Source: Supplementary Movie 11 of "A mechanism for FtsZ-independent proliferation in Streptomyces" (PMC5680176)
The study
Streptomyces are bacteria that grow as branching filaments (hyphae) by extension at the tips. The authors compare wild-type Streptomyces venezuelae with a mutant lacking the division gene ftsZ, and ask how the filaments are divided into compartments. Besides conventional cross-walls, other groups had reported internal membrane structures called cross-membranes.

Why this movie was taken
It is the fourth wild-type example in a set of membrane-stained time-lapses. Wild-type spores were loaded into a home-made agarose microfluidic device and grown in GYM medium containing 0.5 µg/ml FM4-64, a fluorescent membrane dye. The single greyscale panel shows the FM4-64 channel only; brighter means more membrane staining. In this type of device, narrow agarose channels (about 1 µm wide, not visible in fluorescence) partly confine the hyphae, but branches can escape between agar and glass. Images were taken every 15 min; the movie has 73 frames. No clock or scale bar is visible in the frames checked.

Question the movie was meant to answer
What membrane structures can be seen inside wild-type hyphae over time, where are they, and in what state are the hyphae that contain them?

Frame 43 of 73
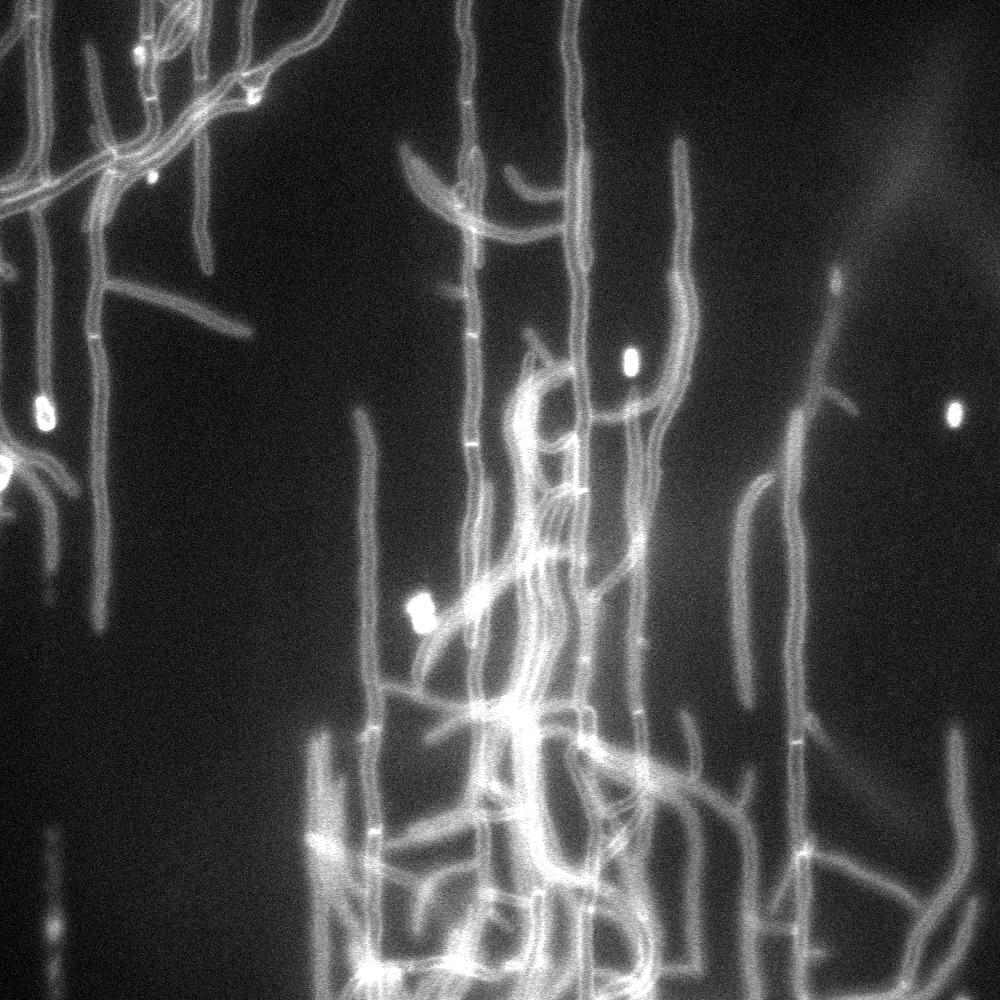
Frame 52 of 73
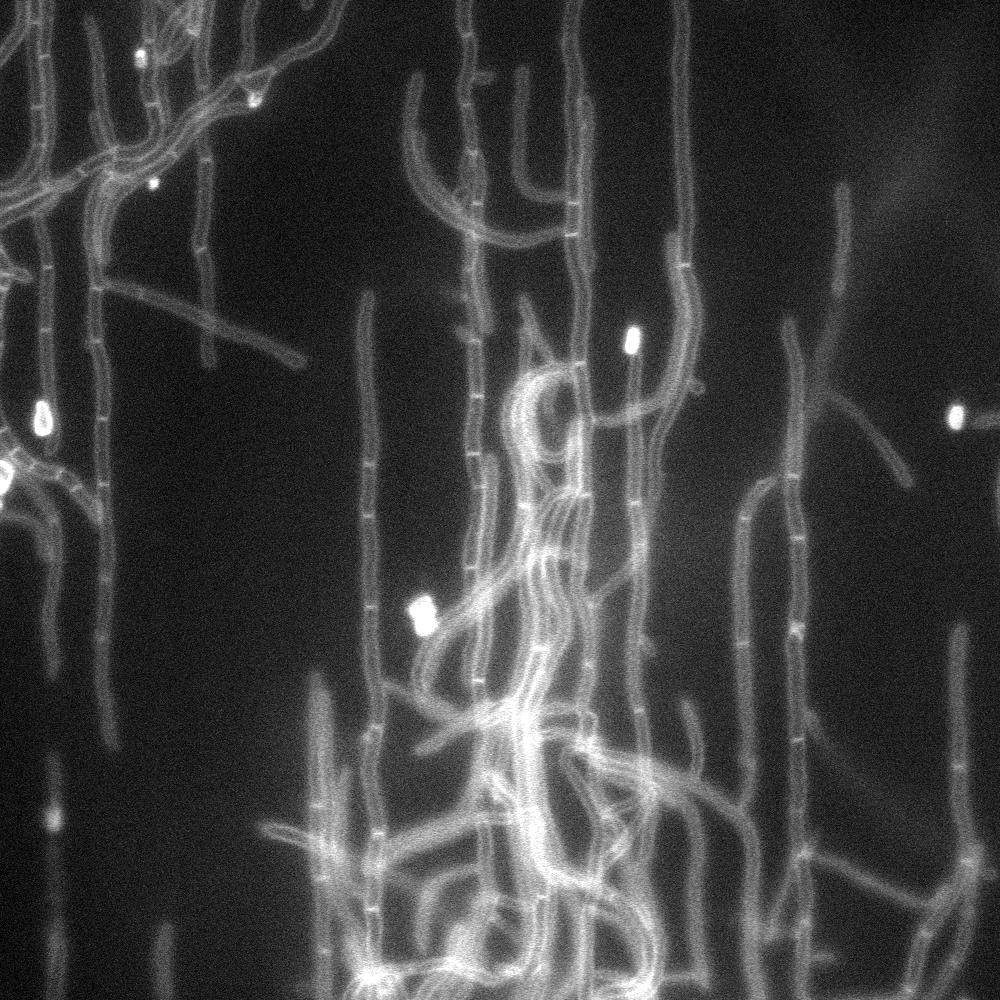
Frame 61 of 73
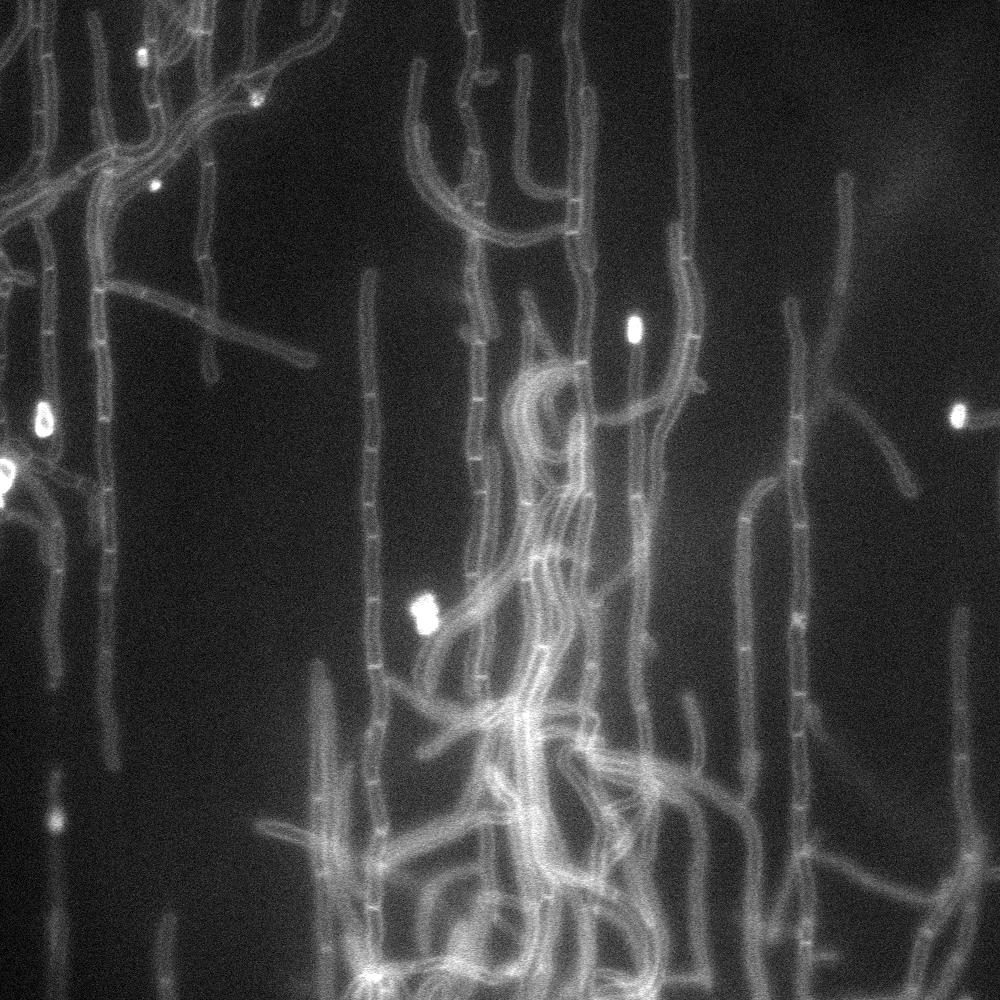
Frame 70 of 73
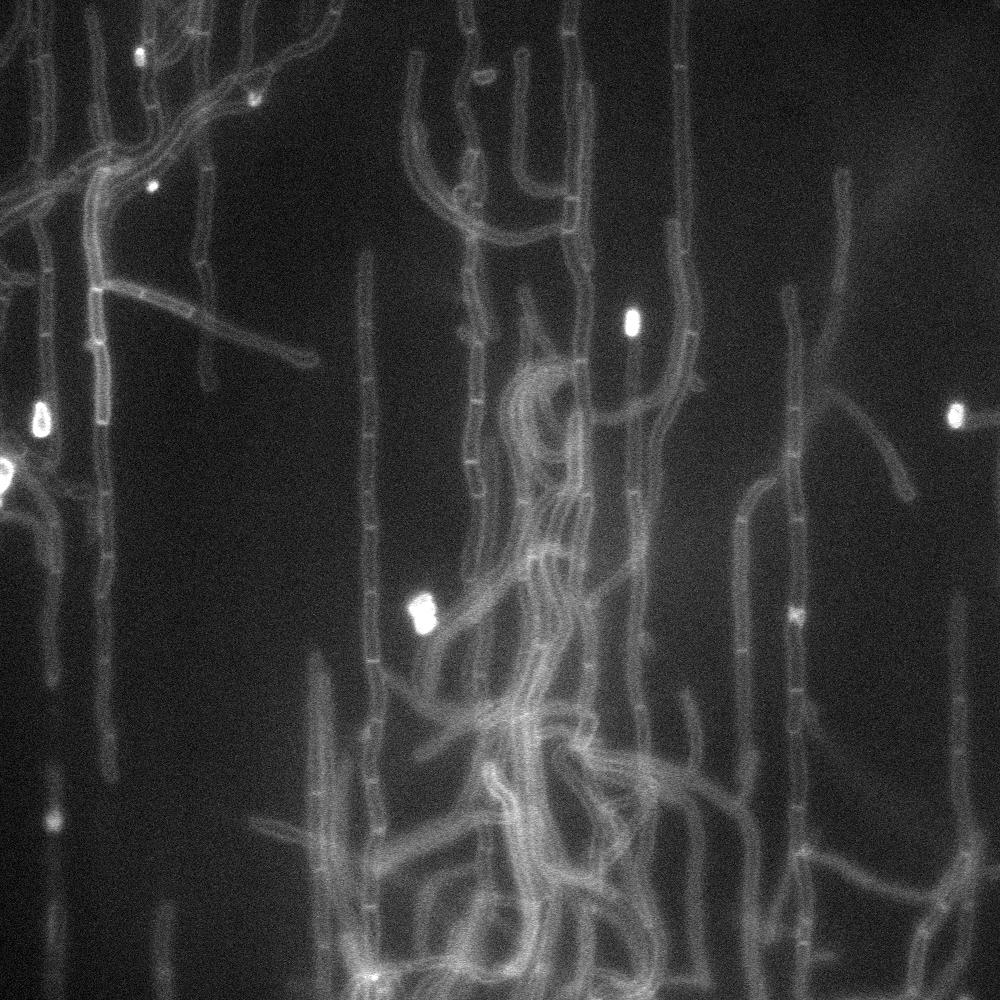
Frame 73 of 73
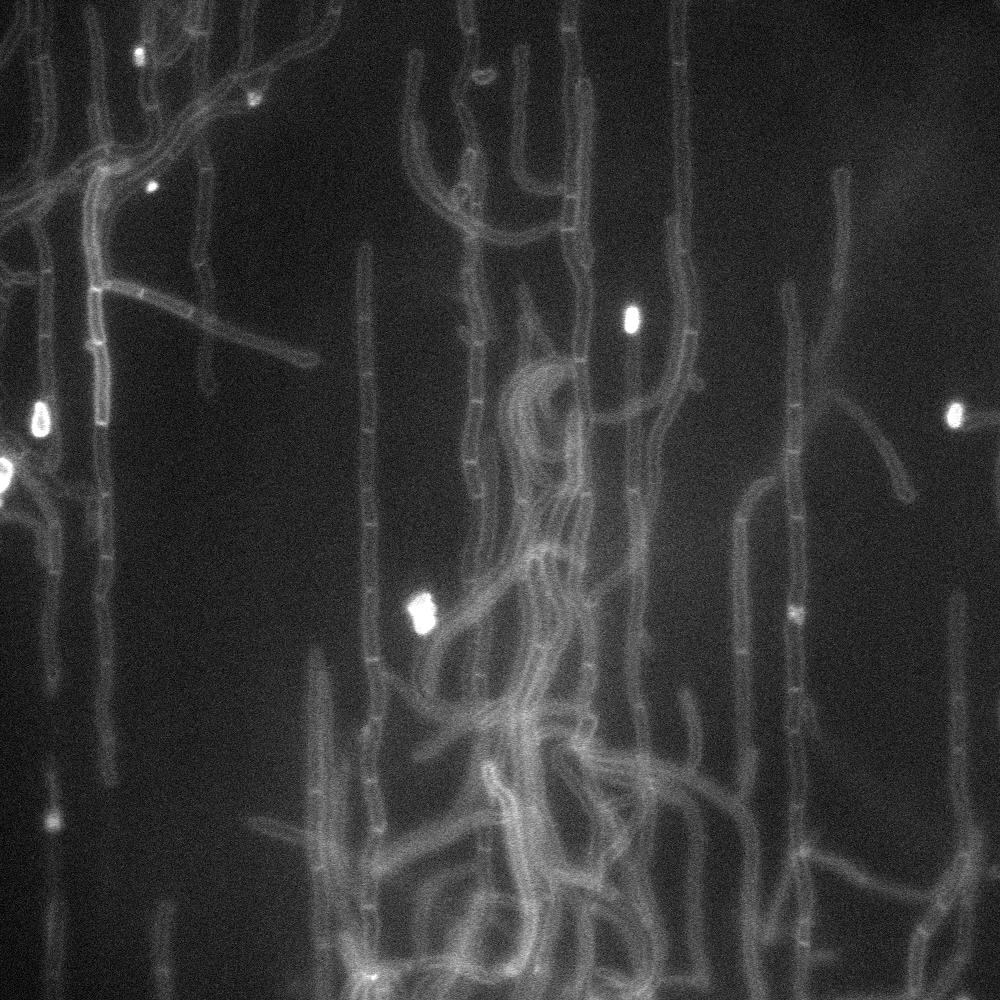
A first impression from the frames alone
Banded, non-apical filament keeps lengthening while tips nearly stall. Persistent bands move tipward, increasingly so toward the tip, and the banded stretch lengthens by about 4% between frames 61 and 73. The inert clump next to the hypha stays put. Strict tip growth predicts fixed distances between old bands. Slow lateral wall insertion, wall relaxation or a turgor or osmolarity change could explain the gradient, which becomes noticeable only because tip growth has almost stopped.

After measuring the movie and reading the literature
Old filament compartments keep lengthening behind slowing tips
In two movies of a bacterium whose filaments are described as lengthening at their tips, nearly all measured older, walled-off compartments behind the tip also lengthened by roughly 1 percent per hour, although the cause was not tested.

The tests that would settle the cause, a pulse-labelled wall and a reversible osmotic shock, cannot be run on these files. The lengthening is measured; its mechanism is not.

Streptomyces hyphae are described as growing at their tips. If that were all, two cross-walls once formed should stay the same distance apart. In this wild-type S. venezuelae movie they do not. Between frames 55 and 73 (4.5 h), 20 of 20 intervals between membrane-stained cross-walls in six hyphae lengthened, median about 5.3%. The hypha beside the spore clump gained 8.3% and the right-hand one 4.7%. One further interval, first seen at frame 62, did not lengthen. Inert spores keep their separations within 0.3%, and cross-walls in a downward-growing hypha move down while the others move up, so drift and agar swelling are excluded. Width is roughly flat.

The first reader's account needs two corrections. The tipward gradient is mostly accumulated displacement. And lengthening is not revealed only by tip arrest: it is faster earlier (3.0 %/h, n=7, against 0.8 %/h, n=19), although a small earlier bin (n=4) reads lower. In the two hyphae checked, about 89% and 64% of late tip advance came from behind the outermost cross-wall.

It repeats clearly in one of five other movies: in Movie 10, 15 of 16 intervals lengthened, median 6.4%, and one hypha became kinked at its septa. Movie 9, the same strain, is mixed (0.45 %/h, 64% positive), S. coelicolor is near zero, and Movie 8 is not a fair test. The claim therefore covers two S. venezuelae movies.

I favour slow side-wall elongation (about 55%), by inference. Elastic stretch from turgor or osmolarity is the main rival (25%). One compartment shortened 5.6% as it began to stain brightly, then regained its length. Eight of 20 intervals gained more than that, but 12 did not, and the recovery shows that length can return passively or by turgor. Wall creep without synthesis (18%) is not separable.

The source text reports tip-elongation rates and no compartment lengths. I opened Fig. 2; Fig. 1 and the supplementary pictures, static by their legends, were not viewed. Five searches found no report of lengthening between vegetative septa; the nearest opened paper, PMC11481543, describes apical extension only. Older non-apical-growth work that I recall was not reached, so novelty is provisional.

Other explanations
1. Rising turgor or falling osmolarity stretching old wall elastically: about 25%. For: shared decline in rate; contraction and re-extension of one compartment; 12 of 20 gains are within the single-case elastic estimate. Against: up to 10% for f55-73, gradual over hours, no clear widening, unequal between compartments.
2. Irreversible wall creep or hydrolase-driven relaxation without net synthesis: about 18%. Compatible with constant width; not separable here. Against: rate is highest early.
3. Drift, agar swelling or scale change: <1%, excluded by inert spores and opposite movements.
4. Straightening or tilt change: about 1%. Tilts of 20-25 degrees would be needed for 8%; local bends may add about 1%.
5. Dragging by tips: <1%; would not lengthen nearly all intervals or kink compartments.

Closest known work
Nearest opened: PMC11481543 (passages): S. venezuelae CglA sits at growing tips and leaves when hyphae stop extending; growth stated as apical extension. Same species; those passages do not treat lengthening between septa. What is left as new: measured lengthening between existing vegetative septa.
PMC5680176 (source, opened): same movies, growth treated as tip extension.
PMC4852455 (opened, passages): S. venezuelae sporogenic hyphae, total extension and slowing near cessation; not interval strain.
PMC6191288 (search text only): mycobacteria label along side walls although they grow from poles; other organism, label not length.
PMC4990651 (search text only): cross-membranes in young S. coelicolor hyphae.
From memory, untested: older work on non-apical growth in Streptomyces (e.g. Kretschmer, 1980s), which could make this a new case of a known kind.

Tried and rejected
- First control coordinates and thresholds missed inert spores; repeated correctly in a check.
- First straightened kymograph trace jumped to the bright clump; replaced by local septum tracking.
- sp2 was dropped as a landmark because it drifts early; the spore by the upper central hypha also shifts in the overview frames.
- Full-track gains of 12-15% (L 3-4, F 0-2, F 2-3, M 1-2) are not used as the main argument: F 0-2 is the contracting compartment, F 2-3 gained while its neighbour contracted, M 1-2 has a 1.26 px residual. The f55-73 values are used instead.
- 'Visible only after tip stall' rejected: faster earlier.
- A check automatic screens contain false intervals; coarse comparison only.
- NADA Movie 1 not analysed: continuous label would not prove late insertion.
- Not done: bright-field viability, pulse label, osmotic shock, dead-compartment control with enough septa.

